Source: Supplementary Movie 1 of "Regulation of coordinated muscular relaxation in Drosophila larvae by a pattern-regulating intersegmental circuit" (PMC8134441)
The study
The authors look for interneurons in the Drosophila larval nerve cord whose activity is related to particular locomotor patterns, and ask how such neurons take part in controlling the body-wall muscles during crawling.

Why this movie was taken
It is part of the first description of the activity of one class of segmentally repeated interneurons (named Canon). The CNS was dissected from a third-instar larva, so there are no muscles or body movement; any rhythmic activity is spontaneous ("fictive" locomotion). R91C05-Gal4 drives the calcium sensor GCaMP6s (brighter when calcium rises) in Canon neurons of abdominal neuromeres A3–A5, and also in Wave neurons and some laterally placed cells. Individual spots are not labelled in the frames. The display appears to be pseudo-coloured, from dark blue (low) to yellow/white (high). Single panel, anterior to the left, after an opening text card. Spinning-disk confocal, 20× objective, recorded at 10 frames per second; movie plays at 3× real speed. No clock or scale bar.

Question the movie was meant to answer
Do the labelled neurons show spontaneous calcium activity in the isolated CNS, and how is it organised in space and time?

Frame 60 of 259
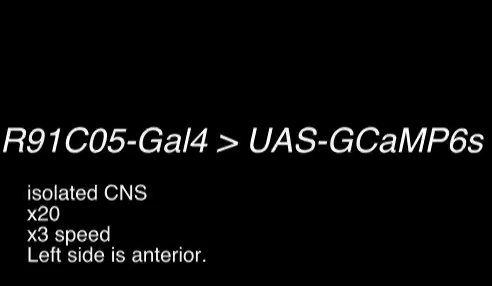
The larval nerve cord drives crawling with a chain of segmentally repeated circuits. In each neuromere, interneurons shape when motor neurons fire, and the motor neurons contract that segment's body-wall muscles. In intact larvae, forward crawling is a contraction wave from tail to head, and backward crawling is a wave from head to tail. Earlier work shows that the isolated CNS still generates such waves without muscles or sensory feedback, so central circuits alone can produce the sequence, usually more slowly than in the animal.

Here R91C05-Gal4 puts GCaMP6s into Canon interneurons of A3–A5, as well as Wave neurons and some lateral cells. When these cells depolarise, calcium enters and GCaMP6s brightens; because this sensor decays slowly, it reports bouts of activity rather than single spikes. If Canon neurons belong to the locomotor network, they should probably become active segment by segment, and the order would suggest which motor programme recruits them. Independent flickering, or simultaneous activity in all segments, would point elsewhere.

The state of the cord cannot be read yet: this frame is only the title card, confirming the genotype, the isolated CNS and the anterior-left orientation. No neuron is visible, so neither baseline calcium nor any rhythm is established.

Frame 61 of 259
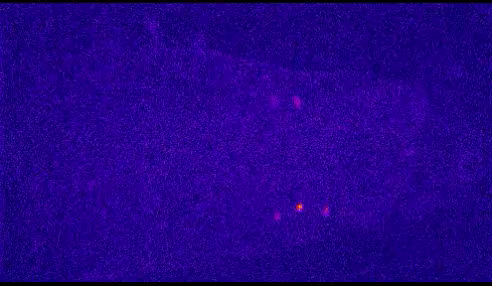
The isolated cord is mostly quiet in this first recorded frame. GCaMP6s signal stands out in only a few discrete spots, probably cell bodies, and the neuropil between them stays near background, so no wave of activity is evident along the cord.

The spots form two rows, one on each side of the midline: three on one side and two on the other. The two on the second side lie roughly opposite two of the three, as expected for bilaterally repeated neurons in neighbouring neuromeres. This fits Canon neurons of A3–A5, but the same line also labels Wave and lateral cells, so the identity is a guess.

The middle cell of the three-cell row is brightest. It may hold more calcium, or simply express more sensor or sit closer to focus. With only a title card before it, this frame sets a starting level and cannot show whether any cell is rising or falling.

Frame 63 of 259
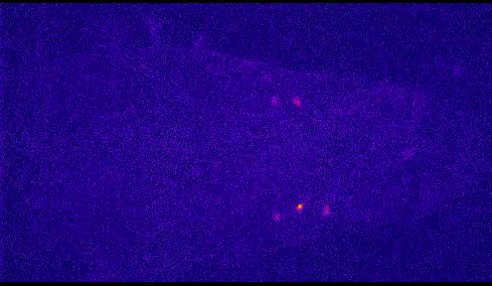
The cord stays in its quiet state. The same five GCaMP6s-bearing cells, three on one side and two on the other, hold nearly the same brightness, and the brightest one remains the middle cell of the three. The more anterior cell of the pair looks slightly clearer, but by no more than frame-to-frame noise, so I would not call it a calcium rise. No signal spreads along the neuropil or passes from one neuromere to the next.

If movie frames correspond one-to-one with camera frames, only about 0.2 s has passed. In other work on isolated larval cords, fictive waves take several seconds or more, so this pause says nothing yet about whether the cells are rhythmic. The stable ranking of the cells probably reflects resting calcium, sensor level or focus, though a slow, sustained calcium elevation in the brightest cell is not excluded.

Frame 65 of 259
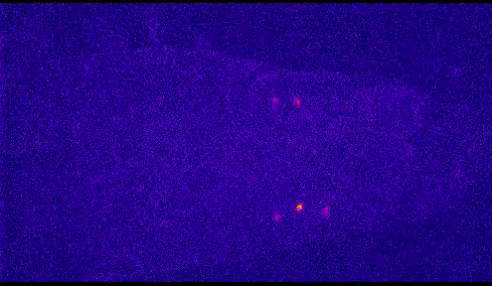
The cord remains between bouts of activity: none of the five GCaMP6s-bearing cells shows a calcium rise, and no signal passes between neuromeres or across the midline. The more anterior cell of the pair, which had looked slightly clearer, does not build on that difference, which supports reading it as noise.

The brightest cell, in the middle of the row of three, neither climbs nor decays. This does not reveal its state: a cell recovering from a recent burst would probably dim as calcium is cleared, but over roughly 0.2 s such a decline would be too small to see with this slow sensor. High resting signal, sustained firing and the tail of an earlier bout all remain possible. The faint haze across the cord gives no local focus of activity, so nothing yet shows whether these neurons take part in a rhythm.

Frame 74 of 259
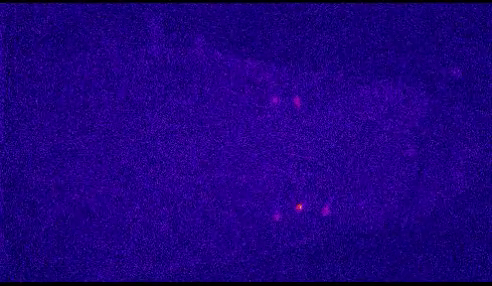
The labelled neurons are still at rest. No cell begins a calcium rise, the pairs across the midline show no shared activation, and the neuropil stays dark, so no fictive wave has reached these neuromeres. If movie frames match camera frames, the quiet period now spans about 1.3 s, still short enough to be a pause between the slow motor cycles known from other isolated larval cords.

The longer wait does not yet settle the state of the brightest cell. Its GCaMP6s signal is slightly lower in the latest frame, a dip no larger than flicker. A gentle decline is not excluded: the posterior cell of the opposite pair loses a little signal over this interval, while the anterior cells do not. This could be the last of an earlier bout or only noise. High resting signal, from sensor level, focus or resting calcium, remains the simplest guess for why this one cell is brightest; tonic firing is still possible.

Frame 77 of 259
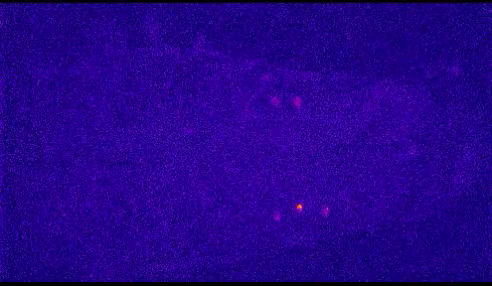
The cord is still at rest: none of the five clear cells shows a calcium rise, and no activity spreads along the neuropil or crosses the midline. The brightest cell is back near its earlier level, so its dip in the previous note was noise. Over about 1.6 s (if movie and camera frames match) the middle and posterior cells lose at most a little signal, too little to tell a high resting level from the very end of an earlier bout.

Just lateral and slightly anterior to the pair, a weak GCaMP6s spot stands out a little from the haze. It could be one of the laterally placed cells this line also labels, but its signal is the same now as earlier in the quiet period. It is a dim, inactive cell at rest rather than one whose calcium is beginning to rise. With no change across the midline or in neighbouring neuromeres, there is no sign of a fictive wave.

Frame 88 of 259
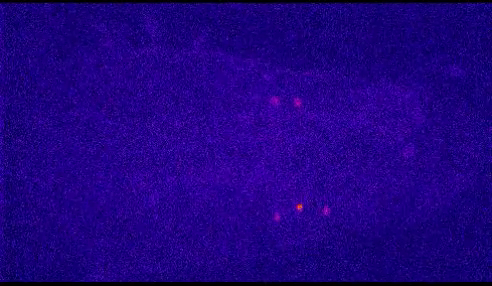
The labelled neurons are still close to rest, but the first hint of new excitation may be appearing at the anterior end. In the last 0.3 s or so the anterior member of the pair holds GCaMP6s signal a little above its resting flicker, and in the latest frame the neuropil at and just anterior to its level lightens faintly. The change is only a few percent of the resting-to-bright range seen among these cells, and its opposite partner does not clearly follow, so it does not yet count as a wave.

The middle and posterior cells do not join; if anything they continue to lose signal very slowly over the quiet period, which now lasts about 2.7 s if movie and camera frames match. The background stays level, so bleaching of the whole field is not the cause, and the cord may still have been finishing an earlier bout when recording began.

The faint lateral spot keeps its level and is best read as a dim, inactive cell. Another weak spot, well posterior and nearer the midline, changes no more than noise. It is worth watching because a forward-type wave would be expected to start in posterior neuromeres, but no neighbour has joined it.

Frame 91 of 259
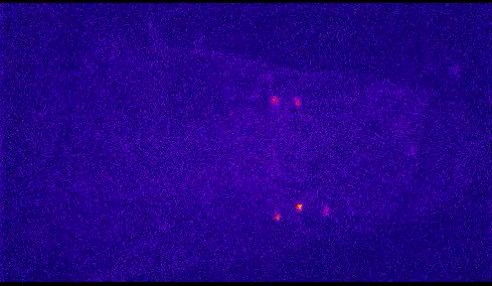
The quiet period is ending: calcium is rising in the anterior labelled cells on both sides of the cord. The most anterior cell of the row of three brightens step by step over about 0.3 s (if movie and camera frames match), and the anterior cell of the pair, roughly opposite, climbs with it to about a third of the way toward a strong response. A diffuse GCaMP6s haze rises with them in the neuropil between these partners and just anterior to them, and a very dim cell one neuromere farther anterior is already brighter. The middle cells have barely begun, and the most posterior cell of the three does not follow. A focus shift or brighter illumination would probably have affected neighbours more evenly.

Left and right partners of one neuromere are probably receiving common excitatory drive, and that drive seems to enter from more anterior neuromeres. Anterior cells leading would suit a backward-type wave, moving from head to tail, but the direction remains a guess until posterior cells follow. The faint posterior spot near the midline has not strengthened, so there is no sign of a posterior start.

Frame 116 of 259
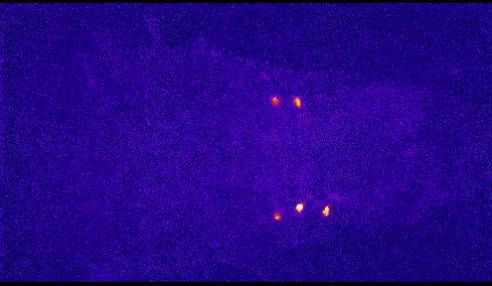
A calcium wave now passes from anterior to posterior through the labelled neurons, supporting the backward-type direction I guessed. Left and right anterior partners reach half of their rise together; the middle partners follow about 0.4–0.5 s later and the posterior cell about 0.6 s after that (if movie and camera frames match). A weak cell opposite the posterior one brightens late too, so three neuromeres join as left-right pairs. Activity overlaps: the anterior cells are already dimming while the middle cells stay high and the posterior cell is at its peak. Staggered rises and falls argue against a focus shift; the brightest middle cell clips the display, so its exact peak is uncertain.

The neuropil lights up as well. Fine transverse and longitudinal GCaMP6s streaks form a ladder between the two rows, spreading backward with the wave, and the streaks medial to the middle and posterior cells rise about 0.2–0.4 s before those cell bodies. Neurites probably receive the input first, with somatic calcium lagging. Excitation is therefore shared across the midline and handed from neuromere to neuromere, through links between these cells or a wider generator driving them. The dissected CNS produces this sequence without sensory feedback from the body, but with no motor neurons recorded, its timing relative to muscle contraction remains unknown.

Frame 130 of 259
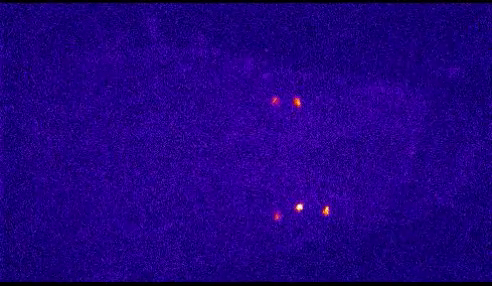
The wave has passed, and the labelled neurons are recovering roughly from front to back. Over about 1.4 s (if movie and camera frames match), the anterior cells on both sides fall to about half of their rise and the posterior member of the pair to about 60%, while the posterior cell of the three, recruited last, still keeps about three quarters. The brightest middle cell also starts down, though display clipping hides part of its decline.

The neuropil recovers much faster than the cell bodies. The ladder of transverse and longitudinal GCaMP6s signal between the rows is nearly gone around the anterior and middle neuromeres, and only a weak streak remains medial to the posterior cell. If these streaks are the neurites of the same cells, firing has probably ended or weakened, and the lasting glow mainly reflects slower calcium clearance from the larger cell bodies together with slow sensor decay; weak continued firing is possible. No cell rises again and no second wave enters from either end, so the activity looks so far like one discrete bout.

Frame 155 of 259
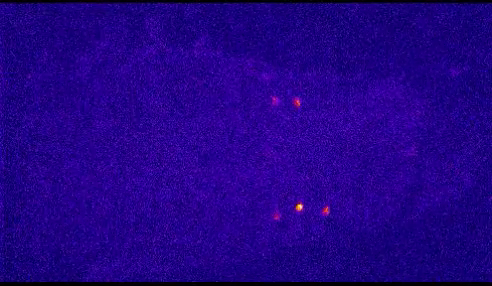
The labelled neurons keep recovering from the single wave, with no new excitation entering from either end. Over about 2.5 s (if movie and camera frames match), GCaMP6s signal falls smoothly in all five cells. The anterior partners fade from about half to about a fifth or a quarter of their rise, so they are faint but not yet at rest. The posterior cell of the three, still very bright at the start, falls faster in absolute terms and catches up to about a quarter, so the front-to-back lag has nearly closed. The brightest middle cell drops out of display clipping and is now the slowest, still keeping about two fifths.

The neuropil between the rows is back to background while the cell bodies still glow. The decline is gradual, with no abrupt shut-off or secondary bump, and the bodies take about 2.5–4 s from peak to lose half their signal. Slow clearance from the cell bodies after a strong bout, stretched by the sensor, explains this more simply than prolonged firing, which should probably keep neurites bright too. The side-to-side pairing persists during recovery, but recurrence is still untested.

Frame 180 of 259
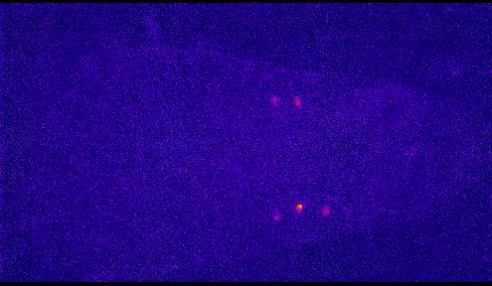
The labelled neurons have almost returned to rest, and no new excitation has reached them. Over about 2.5 s (if movie and camera frames match), every cell loses most of what remained of its GCaMP6s signal. The anterior partners complete their recovery on both sides, from about a quarter of their rise to within a tenth or less of rest. The posterior cell of the three and the posterior member of the pair fade to weak spots only slightly above their resting level. The brightest middle cell keeps falling toward its own high baseline, still the brightest as it was before the wave.

The background stays level while all cells approach their separate pre-wave levels, which argues against bleaching or focus drift. The fall slows in its second half, as expected when calcium clearance and sensor decay are finishing, so continued firing now looks less likely, though not excluded. About 9 s after the first rise, the network has produced one wave followed by silence, so whether it repeats remains open.

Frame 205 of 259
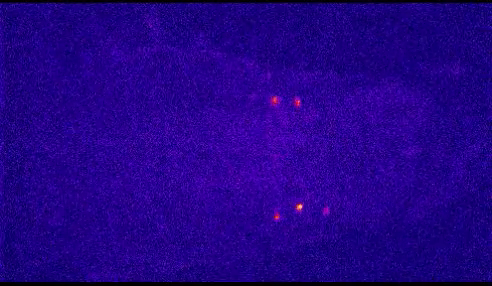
The cord is starting a second bout, again from its anterior end. For about 2 s (if movie and camera frames match) the labelled cells stay quiet, with the brightest middle cell losing the last of its extra GCaMP6s signal. Then, within about 0.5 s, calcium climbs in the anterior partners on both sides together, to half of a full response. The very dim cell one neuromere farther anterior leads slightly, as before. The middle cell of the three and its opposite partner have just begun to brighten, while the posterior cell stays faint, so excitation has probably not reached it yet.

A GCaMP6s haze in the neuropil between the anterior partners rises slightly before their cell bodies, so input probably reaches their neurites first. The same leading pair and left-right symmetry make a chance burst unlikely and favour a shared descending or segmental drive, as in a backward-type programme. About 11 s separates the two onsets, longer than the roughly 6 s cycle reported for backward waves within bouts in isolated cords [PMC4637366], and two onsets cannot establish a regular rhythm. Whether this becomes a full wave depends on the posterior cell following.

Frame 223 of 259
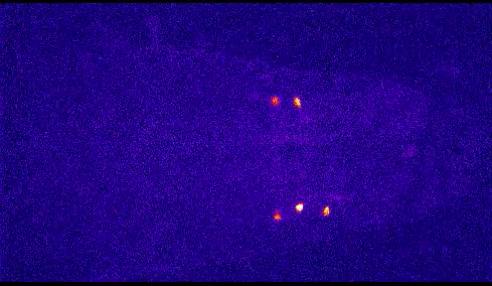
The second bout becomes a full wave: excitation reaches the posterior cell of the three, the step my last note was waiting for. The anterior partners nearly double their rise and then begin to dim on both sides. The middle partners reach half of their rise about 0.4 s after them and stay high. The posterior cell barely changes at first, then jumps within about 0.3 s (if movie and camera frames match), half-risen about 0.5 s after the middle cells, and climbs slowly to the current frame.

Two waves with the same head-to-tail order and left-right pairing, and nearly the same delays, suggest that the isolated network repeats a backward-type programme, although two cycles do not show regular timing. The delay before the sharp posterior rise suggests that each neuromere is recruited in turn rather than all driven together.

The ladder of GCaMP6s signal in the neuropil returns with the wave. The streaks medial to the middle and posterior cells brighten about 0.3 s before those bodies, as in the first wave, so they are probably neurites receiving the incoming excitation. Whether Canon cells pass the wave on or only follow a wider generator cannot be decided without manipulating them.

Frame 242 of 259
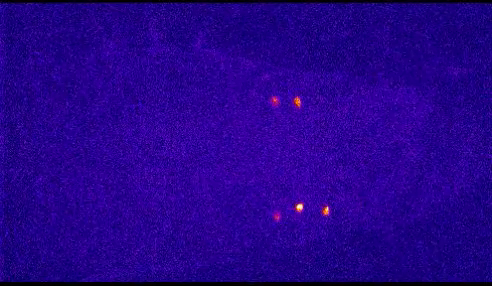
The second wave has crossed the labelled neuromeres, and the neurons are now recovering, again roughly from front to back. The posterior cell of the three stays near its peak for about 1 s (if movie and camera frames match), then fades and remains far above rest. The anterior partners, already past their peaks, keep dimming on both sides to about half of their rise and are now the faintest. The posterior member of the pair dims too, while the brightest middle cell falls less, partly because display clipping still hides its decline.

No cell rises again, so excitation has probably weakened or ended, with calcium clearance and sensor decay shaping the tail as after the first wave. This repeated recovery order strengthens the case for a stereotyped programme. The neuropil ladder again fades ahead of the cell bodies: the streak medial to the posterior cell has lost more than half of its signal and is close to background, while that cell keeps about two thirds. If it is neurites, their thin processes clear calcium faster than the cell body.

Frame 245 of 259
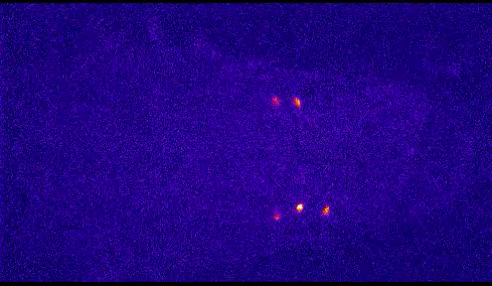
The labelled neurons stay in the slow recovery from the second wave, and no new excitation enters from either end. Over about 0.3 s (if movie and camera frames match), the posterior cell of the three dims at most slightly, and the other cells hold their GCaMP6s level to within flicker. The anterior partners remain faintest and the brightest middle cell still saturates the display, so the order left by the head-to-tail recruitment persists.

So little change is expected: after the first wave these cells took several seconds to approach rest, so a fraction of a second of calcium clearance and sensor decay is hardly visible. The signal alone cannot separate this tail from weak waning firing. Left and right partners stay matched in the anterior neuromere, and no neurite signal stands out in the neuropil, so nothing yet suggests a third bout.

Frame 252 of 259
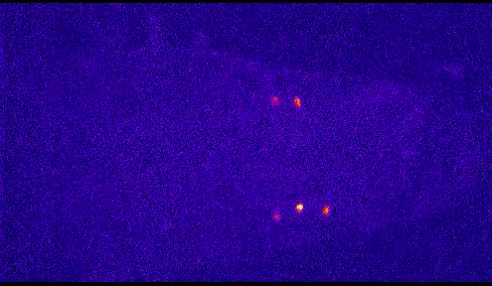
The labelled neurons continue to recover from the second wave, and no third one enters from either end. Over about 0.7 s (if movie and camera frames match), GCaMP6s signal slips further in all five cells. The posterior member of the pair dims most clearly, the posterior cell of the three and the brightest middle cell fall by about a tenth of their rise, and the middle cell is leaving display clipping. The anterior partners also lose a little on both sides and are now at about a third of their rise.

The decline is shared by every cell and has no secondary rise, which fits calcium being cleared after excitation has weakened or ended, slowed by sensor decay. Weak waning firing could give the same slope, but the neuropil between the rows is already back near background, as it was after the first wave once activity had passed. The anterior cells led both waves, so a third would probably show there first; their continued fall suggests the network is again between bouts.

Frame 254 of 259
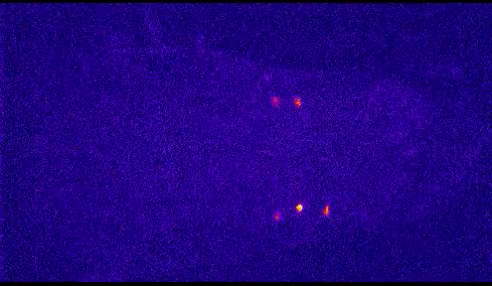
The labelled neurons remain in the tail of the second wave, with no new excitation in any neuromere. Over about 0.2 s (if movie and camera frames match), all five cells hold their GCaMP6s level to within flicker. The posterior member of the pair may slip slightly further, in line with its earlier decline. The anterior partners, which led both waves, stay faint on both sides, and the neuropil shows no local signal.

This silence says little about whether the rhythm continues. The two wave onsets were about 11 s apart, and only about 5 to 6 s have passed since the second began. If the network kept a similar interval, which two cycles cannot establish, a third wave would start only after this recording ends. The present quiet therefore fits an ordinary pause between bouts, with calcium clearance and slow sensor decay probably setting the remaining glow.

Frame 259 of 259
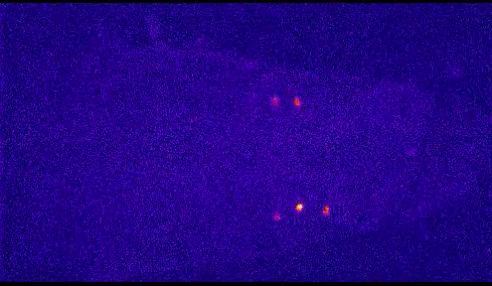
The neurons are still recovering from the second wave as the recording ends, and no third bout begins. Over about 0.5 s (if movie and camera frames match), GCaMP6s signal falls a little further in the posterior cell of the three and the posterior member of the pair. The anterior partners stay faint and level, and the brightest middle cell hardly changes. The faint posterior spot near the midline is visible again but still only flickers, so it gives no evidence of a tail-end start.

The movie therefore shows spontaneous, segmentally ordered activity: two head-to-tail waves about 11 s apart, shared by left and right partners, without sensory feedback. This fits recruitment by a backward-type programme. Because the cells are unlabelled, calling them Canon remains probable rather than shown. Whether they help relay the wave or only follow it, and whether they fire during muscle contraction or relaxation, would need manipulation and simultaneous motor neuron recording.

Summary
Segmental circuits in the larval nerve cord recruit neuromeres in turn, and GCaMP6s reports when labelled neurons join. Times count from the first recorded frame (61), assuming movie and camera frames match. Five clear cells, probably Canon cell bodies, form two opposing rows and stay quiet for about 2.5 s. Calcium then rises together in the anterior partners, about 0.4–0.5 s later in the middle partners, and about 0.6 s after that in the posterior cell of the three, which peaks by about 5 s. A very dim cell farther anterior leads, and a dim cell opposite the posterior one joins late. Transverse and longitudinal neuropil signal spreads backward with the wave as a ladder, its local streaks brightening about 0.2–0.4 s before nearby cell bodies and fading sooner. The bodies are almost at rest by about 12 s. A second wave begins anteriorly at about 14 s, reaches the posterior cell by about 15 s, and is still decaying when recording ends at about 20 s. Probably a central wave generator excites left and right partners together and recruits each neuromere with a delay. This movie cannot show whether the cells relay the wave or only follow it.

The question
Yes: the labelled neurons are spontaneously active in the isolated CNS. Their activity comes as bouts, shared by left and right partners and travelling head to tail. Frames 61–85 show rest, 88–116 the first wave, 116–180 recovery, 200–223 the second wave, and 223–259 its decay. The movie answers clearly that activity occurs, and its order among these cells. It answers only partly how the activity repeats, because two onsets about 11 s apart cannot establish a rhythm. Canon identity is probable: lateral rows of cell bodies and a ladder of neurites also appear in the study's companion movies made with a more specific Canon line. The link to backward locomotion is inferred here from direction; the companion movie that also labels aCC motor neurons shows Canon cells joining a head-to-tail motor wave.

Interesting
First, the cell bodies glow for seconds after recruitment (about 2.5–4 s from peak to half), while the neuropil signal beside them fades sooner. Slow calcium clearance from cell bodies explains this better than prolonged firing, but the streaks are not proven to be these cells' own neurites. Voltage imaging or patch recording would separate the two.

Second, the middle cell of the three is brightest at rest, well above its opposite partner, yet joins both waves. Its resting level is similar before both waves, so higher sensor expression or sharper focus is the likely reason; tonic firing is possible. In the opening seconds the middle and posterior cells also decline very slowly over a level background, so recording may have begun in the tail of an earlier bout. A calcium-insensitive red marker and a longer baseline would test this.

Third, both waves run head to tail, with none in reverse. Isolated cords make both wave directions [PMC4637366], so these cells may be recruited selectively by the backward programme, or this excerpt may simply contain no forward waves. Two bouts cannot decide; longer recordings with motor neurons imaged would. Whether Canon output helps carry the wave is a separate matter: in the companion example with Canon synaptic release blocked by tetanus toxin, Canon activity dies out after a few neuromeres, whereas it continues farther back in the control. This favours a contribution to their own propagation, from one cord each.

